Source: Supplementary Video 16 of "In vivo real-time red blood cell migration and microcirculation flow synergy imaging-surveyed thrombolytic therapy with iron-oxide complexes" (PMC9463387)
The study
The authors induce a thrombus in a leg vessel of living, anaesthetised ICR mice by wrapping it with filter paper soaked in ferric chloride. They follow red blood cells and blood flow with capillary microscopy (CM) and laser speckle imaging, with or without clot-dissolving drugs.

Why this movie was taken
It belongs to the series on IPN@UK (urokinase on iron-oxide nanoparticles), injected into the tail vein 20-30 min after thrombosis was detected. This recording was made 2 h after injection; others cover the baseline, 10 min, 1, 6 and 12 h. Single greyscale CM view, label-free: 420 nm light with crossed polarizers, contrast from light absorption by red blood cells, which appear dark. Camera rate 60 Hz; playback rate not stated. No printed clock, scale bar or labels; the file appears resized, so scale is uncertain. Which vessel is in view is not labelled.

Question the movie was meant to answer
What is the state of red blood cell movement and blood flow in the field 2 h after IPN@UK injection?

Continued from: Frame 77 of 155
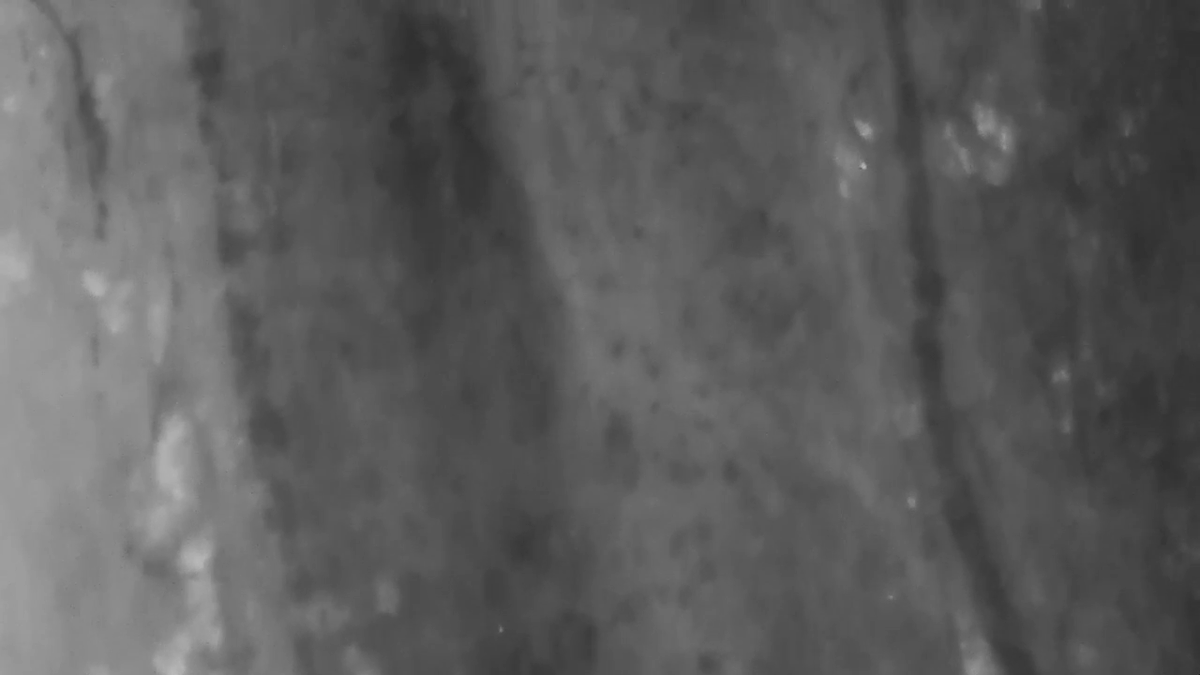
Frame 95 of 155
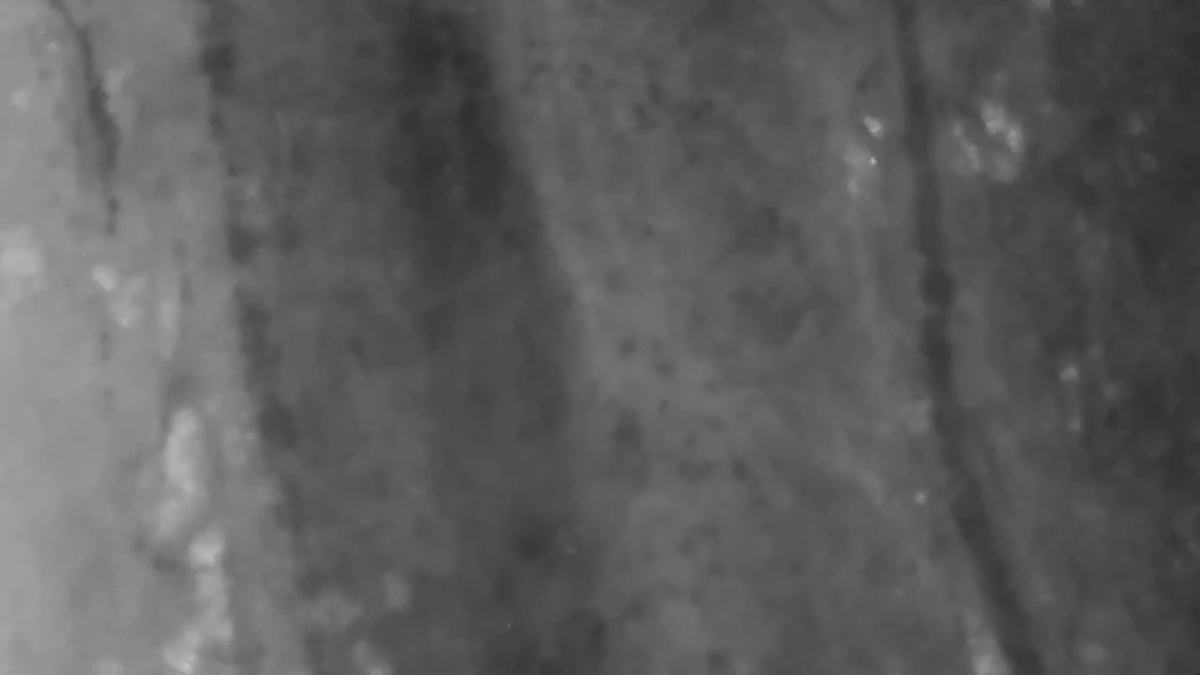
The leg tissue's lengthwise slide nearly ends. It continues only slightly at first and holds, slips back abruptly midway, recovers most of that within a few frames, then slips back slightly again. Meanwhile the tissue moves toward the narrow vessel's side in two short jumps. The back-and-forth suggests brief tugs followed by partial recoil, whatever pulls the leg. Tissue beyond the broad band slips back further than the rest, so the leg or the view rotates or deforms a little.

The calm start of this interval gives a fairer test of blood transport, and red cells still show none. The narrow vessel's bulge is crisper, probably through less motion blur, but it moves with the neighbouring spots and the column stays filled with no clear change in calibre. The interrupted line beyond the broad band keeps its segments and gaps, and the band's edge clumps keep their spacing. If these are red cells, they have remained stationary throughout this stretch. The paler part of the band's dark side persists without visibly spreading, so there is no sign of clot breaking up. Uniform flow inside the filled vessels remains possible.

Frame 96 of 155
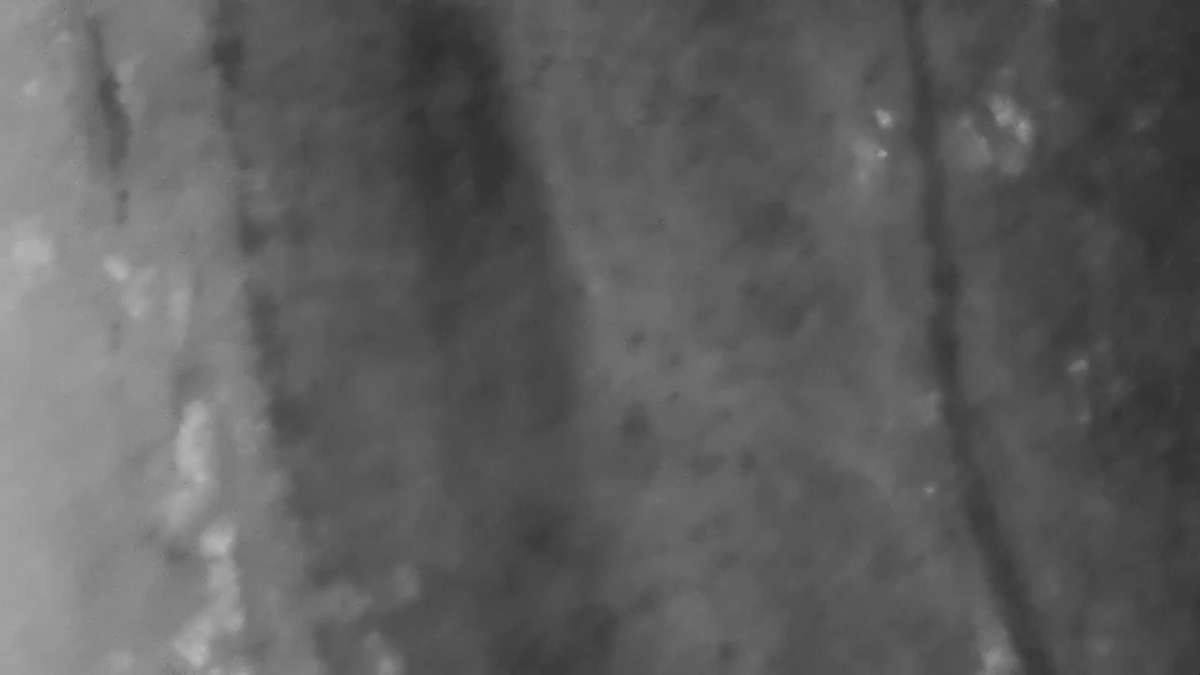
The leg tissue jumps again, and the red cells are carried with it. In this single frame step, both vessels and the tissue around them shift toward the narrow vessel's side and back along the vessels, undoing a little of the earlier lengthwise slide. The tissue beyond the broad band moves about two fifths further than the narrow vessel, so the view rotates or deforms slightly as well as shifting. A breath, a muscle twitch, a transmitted pulse or a jolt to the leg or camera could each have caused it.

The narrow vessel's bulge becomes less distinct, but the spots between the vessels smear too, so this is probably motion blur and not a cluster of red cells dispersing. The clumps along the broad band's edge and the surviving segments of the interrupted line move with neighbouring tissue. The narrow vessel stays filled, with no clear change in calibre. Red cells show no separate transport, and one step cannot tell stasis from uniform flow or show lysis.

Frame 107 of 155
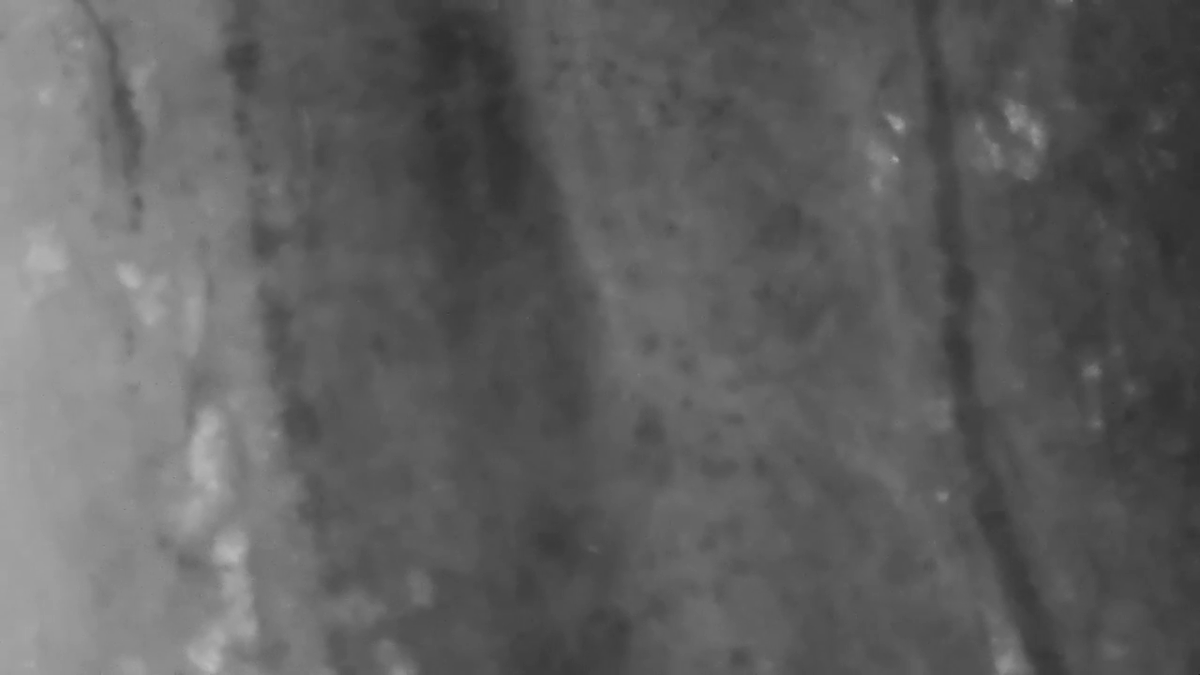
The leg tissue almost settles after its jump, and red cells again show no transport of their own. The tissue moves slightly toward the narrow vessel's side at first, holds nearly still for most of the interval, then shifts further that way in the last two frame steps, with a small slide along the vessels. Another short pull from breathing, muscle or a transmitted pulse fits this stop-and-go pattern.

As the tissue slows, the narrow vessel's bulge sharpens again in the same place along the column, confirming that motion blur, not red-cell dispersal, had softened it. During the still phase a passing cluster should have slid along the wall; the bulge stays put, so it is either a local widening or immobile cells. The interrupted line keeps its gaps, and the broad band's edge clumps keep their spacing as they travel with nearby tissue. Unseen uniform flow remains possible in the filled vessels, and nothing shows clot dissolving.

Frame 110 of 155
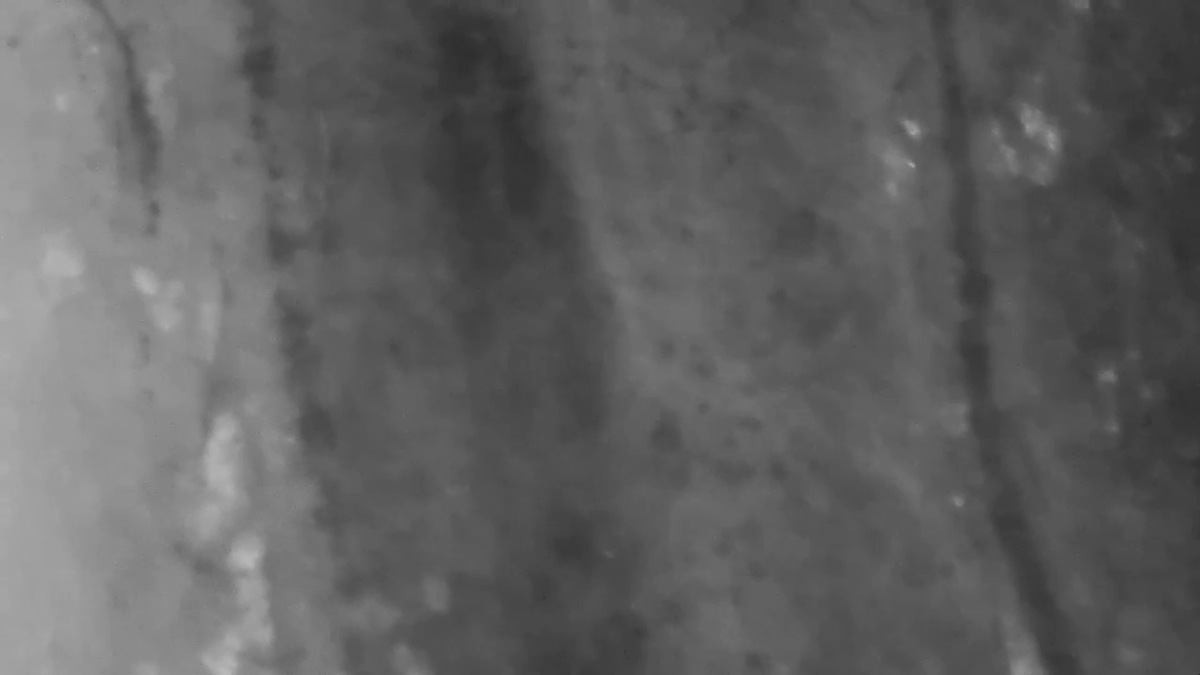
The leg tissue continues the pull that began just before this interval, and it carries the vessels and their red cells along. Nearly all structures move toward the narrow vessel's side with a smaller slide along the vessels. Most of the movement comes in the first two frame steps, then the sideways part slows and the lengthwise part almost stops. That is consistent with one brief tug fading, from a breath, muscle twitch or transmitted pulse.

Red cells still show no transport of their own. The narrow vessel's bulge moves by the same amount as the spots in the tissue beside it, and the column shows no plasma gap or change in calibre. The broad band's edge clumps and the interrupted line's segments also keep their spacing. Three frame steps would miss very slow flow, and uniform flow in the filled vessels remains possible, so reperfusion is still untested and there is no visible sign of clot dissolving.

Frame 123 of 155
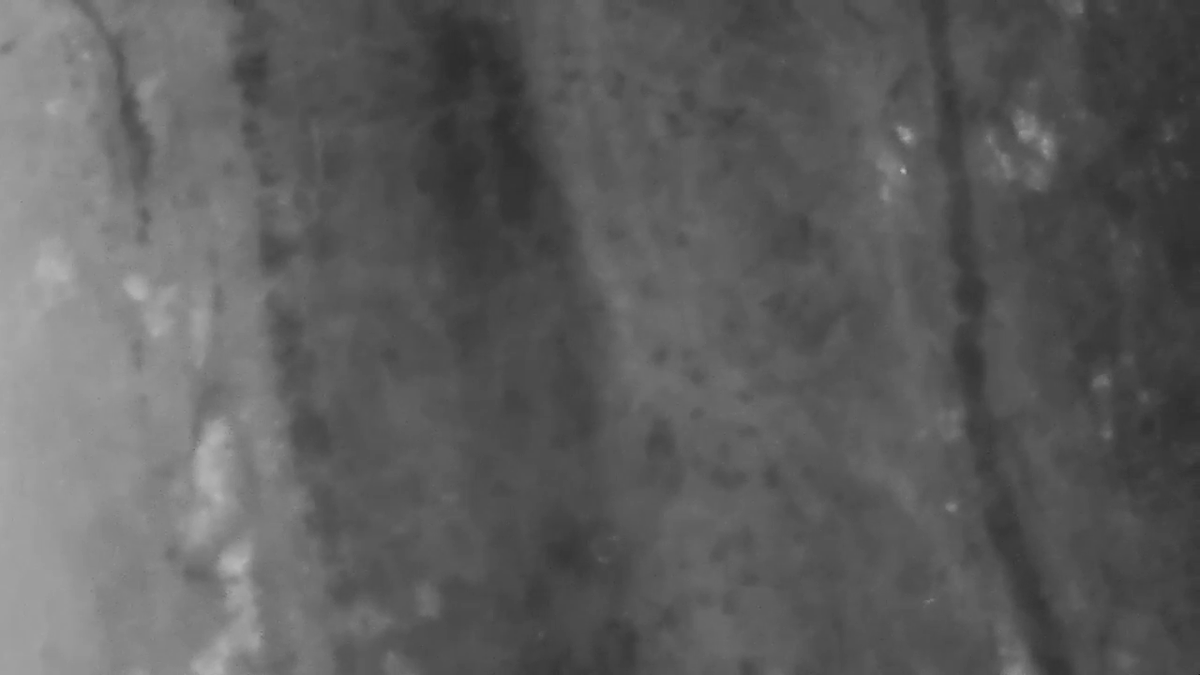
The leg tissue reverses again, and the red cells are carried with it without visible transport of their own. The last tug toward the narrow vessel's side runs on for a few frames. The tissue then swings back the other way with a short lengthwise slide, pauses, and drifts further from that side while its lengthwise position holds. Recoil after a brief pull could explain the sideways return, but the lengthwise displacement does not recoil. Tissue beyond the broad band swings a little further than tissue near the narrow vessel, so the leg probably deforms or rotates slightly again.

The narrow vessel's bulge sharpens into a bead with a slight waist beside it. The lumen is roughly a tenth narrower at the waist than at the bead, and the bead stays at the same place relative to neighbouring spots, favouring a fixed widening of the lumen or immobile cells over a passing cluster. The interrupted line keeps its gaps and the broad band's edge clumps keep their order. Uniform flow in the filled vessels remains possible, and nothing shows clot dissolving.

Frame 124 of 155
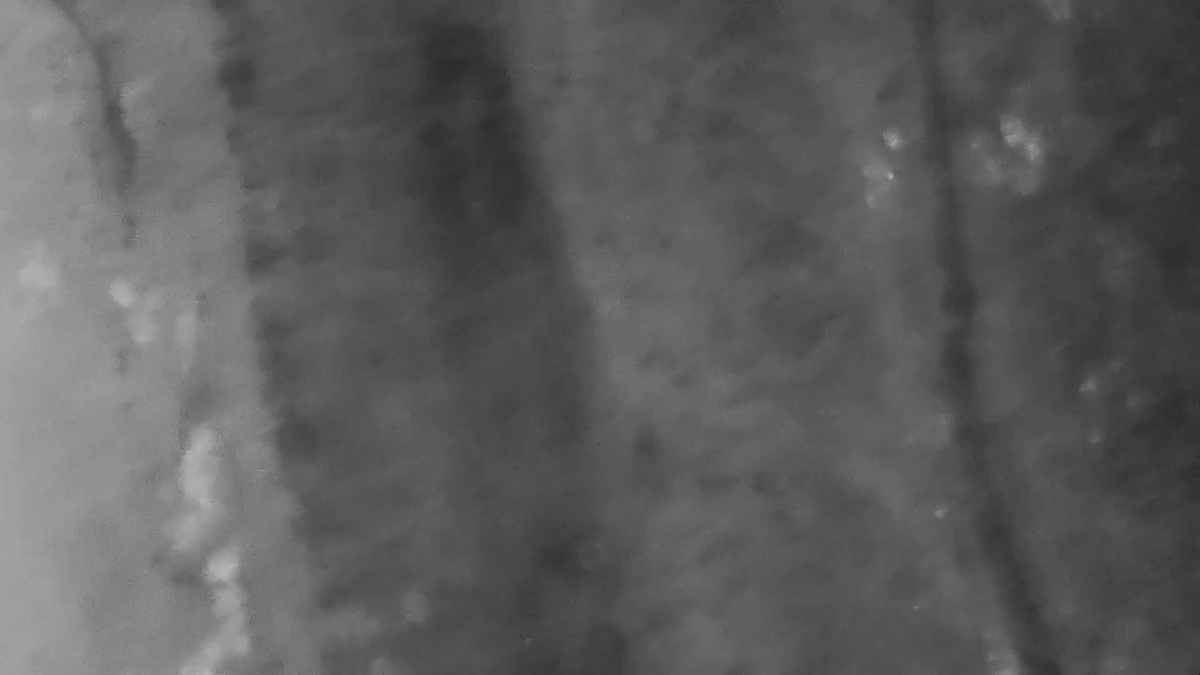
The leg tissue jumps in this single frame step, continuing the drift away from the narrow vessel's side with a smaller slide along the vessels, and it carries the red cells with it. Spots beyond the broad band shift about a third further than the narrow vessel and its surroundings, so the tissue is not moving quite rigidly; the leg deforms or rotates a little as it goes. Recoil from the last tug may be speeding up, or a new breath, twitch, transmitted pulse or camera shift may be responsible.

Fine oblique streaks appear across the broad band and the tissue between the vessels. They follow the direction of tissue movement and also lie outside the vessels, so they are probably motion blur and not streaming red cells. The same blur softens the narrow vessel's bead, which moves with neighbouring spots. The interrupted line's segments and the broad band's edge clumps keep their spacing.

Red cells show no separate transport, and one step cannot distinguish stasis from uniform flow or show lysis.

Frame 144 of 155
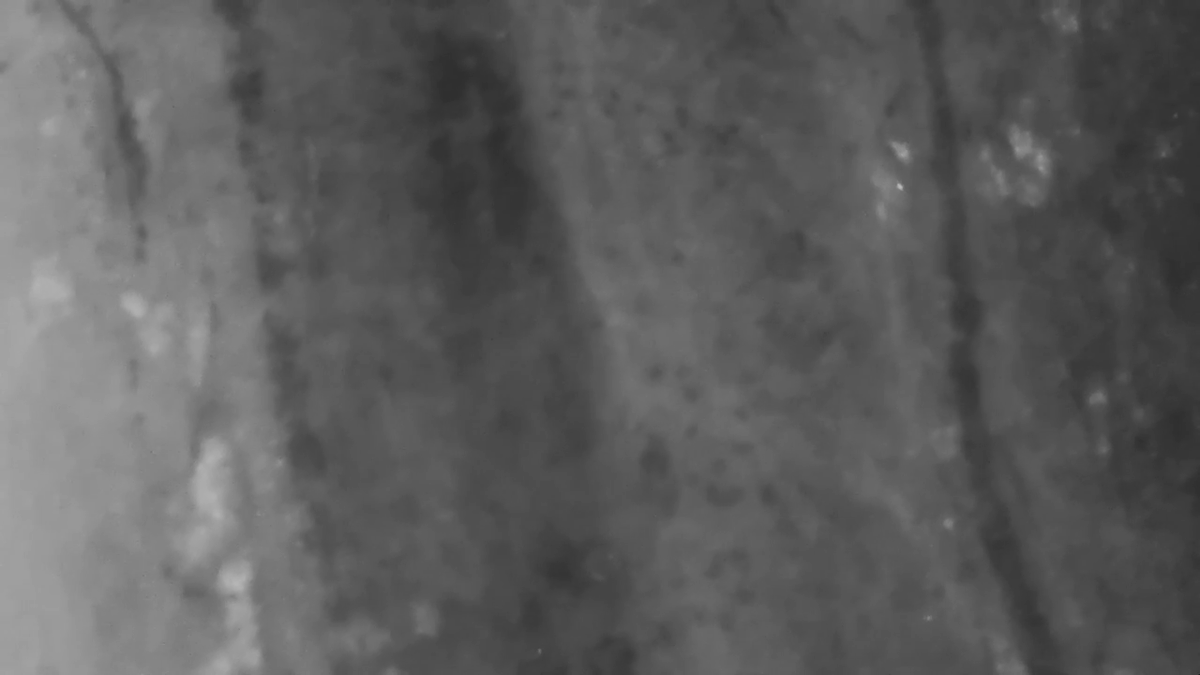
The leg tissue only partly undoes its last jump, and the red cells again move only with it. It wavers sideways and ends about half-way back toward the narrow vessel's side, but its slide along the vessels carries on in the same direction as the jump until it nearly settles about two-thirds of the way through. Sideways recoil after a brief pull fits the first part; the continuing lengthwise displacement does not look like recoil and could be a shift of the leg under the camera.

As the tissue slows, the oblique streaks give way to distinct spots between the vessels, which supports motion blur over streaming red cells. The narrow vessel's bead sharpens and stays beside the same spots. The interrupted line resolves into a thin curved stretch that widens and then tapers, more like a small vessel than a fold; its breaks persist, as do the broad band's edge clumps.

If frames match the camera rate, the calmest part at the end lasts only about a tenth of a second, so slow flow could escape notice. Uniform flow in the filled vessels also remains possible, and no clot visibly dissolves.

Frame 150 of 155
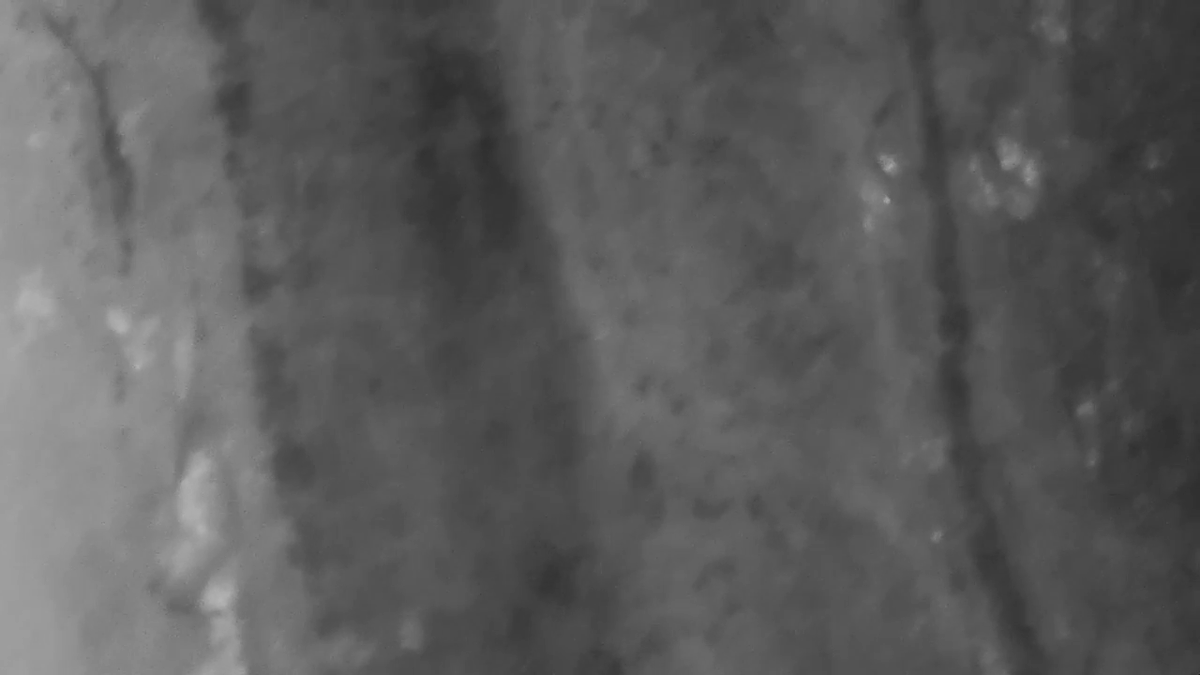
The leg tissue pauses, reverses and then jumps again, and the red cells are carried with it. It moves slightly further toward the narrow vessel's side in the first frame step and stops in the second. Over the next three steps it swings back the other way by several times as much, with some lengthwise slide, and the final step adds an abrupt pull, oblique to the vessels, that accounts for a little over half of the lengthwise shift. The calm phase was therefore another pause between movements, from a breath, muscle twitch, transmitted pulse or shift of the leg under the camera. Tissue beyond the broad band again moves further, as uneven deformation or rotation of the leg would produce.

The lengthwise part could pass for flow, but the narrow vessel's bead shifts with the spots beside it. The clumps on the broad band's edge and the segments of the thin curved vessel likewise travel with their own neighbours. Any red cells in those segments have probably stayed put. Both larger vessels remain filled, so uniform flow inside them is still possible, and no clot visibly breaks up.

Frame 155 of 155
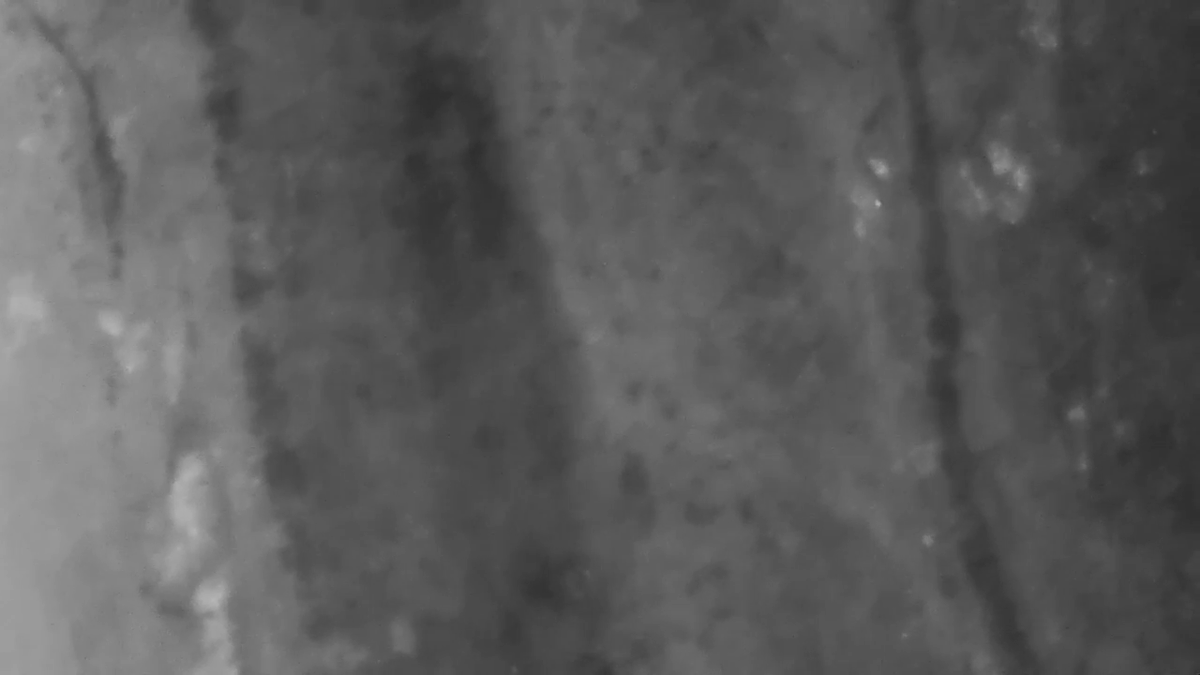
The leg tissue is easing out of its last pull, and the red cells still travel only with it. Most of the shift, away from the narrow vessel's side with a smaller slide along the vessels, comes in the first frame step; the tissue then nearly settles.

In the calmer tissue, the broad band's dark side shows two heavily absorbing streaks that fade along its length, with another dark patch beyond the paler stretch. These hold their shape and move with the edge clumps. Steady streaming would more easily give bands continuous along the vessel, which weakens my first suggestion of uneven streaming and favours immobile packed cells, clot, or changes in vessel depth. The narrow vessel's bead also moves with neighbouring spots.

If frames match the camera rate, the movie covers about 2.6 seconds. It shows filled vessels without demonstrable red-cell transport or lysis, but cannot exclude uniform flow; judging the drug needs the other time points or speckle imaging.

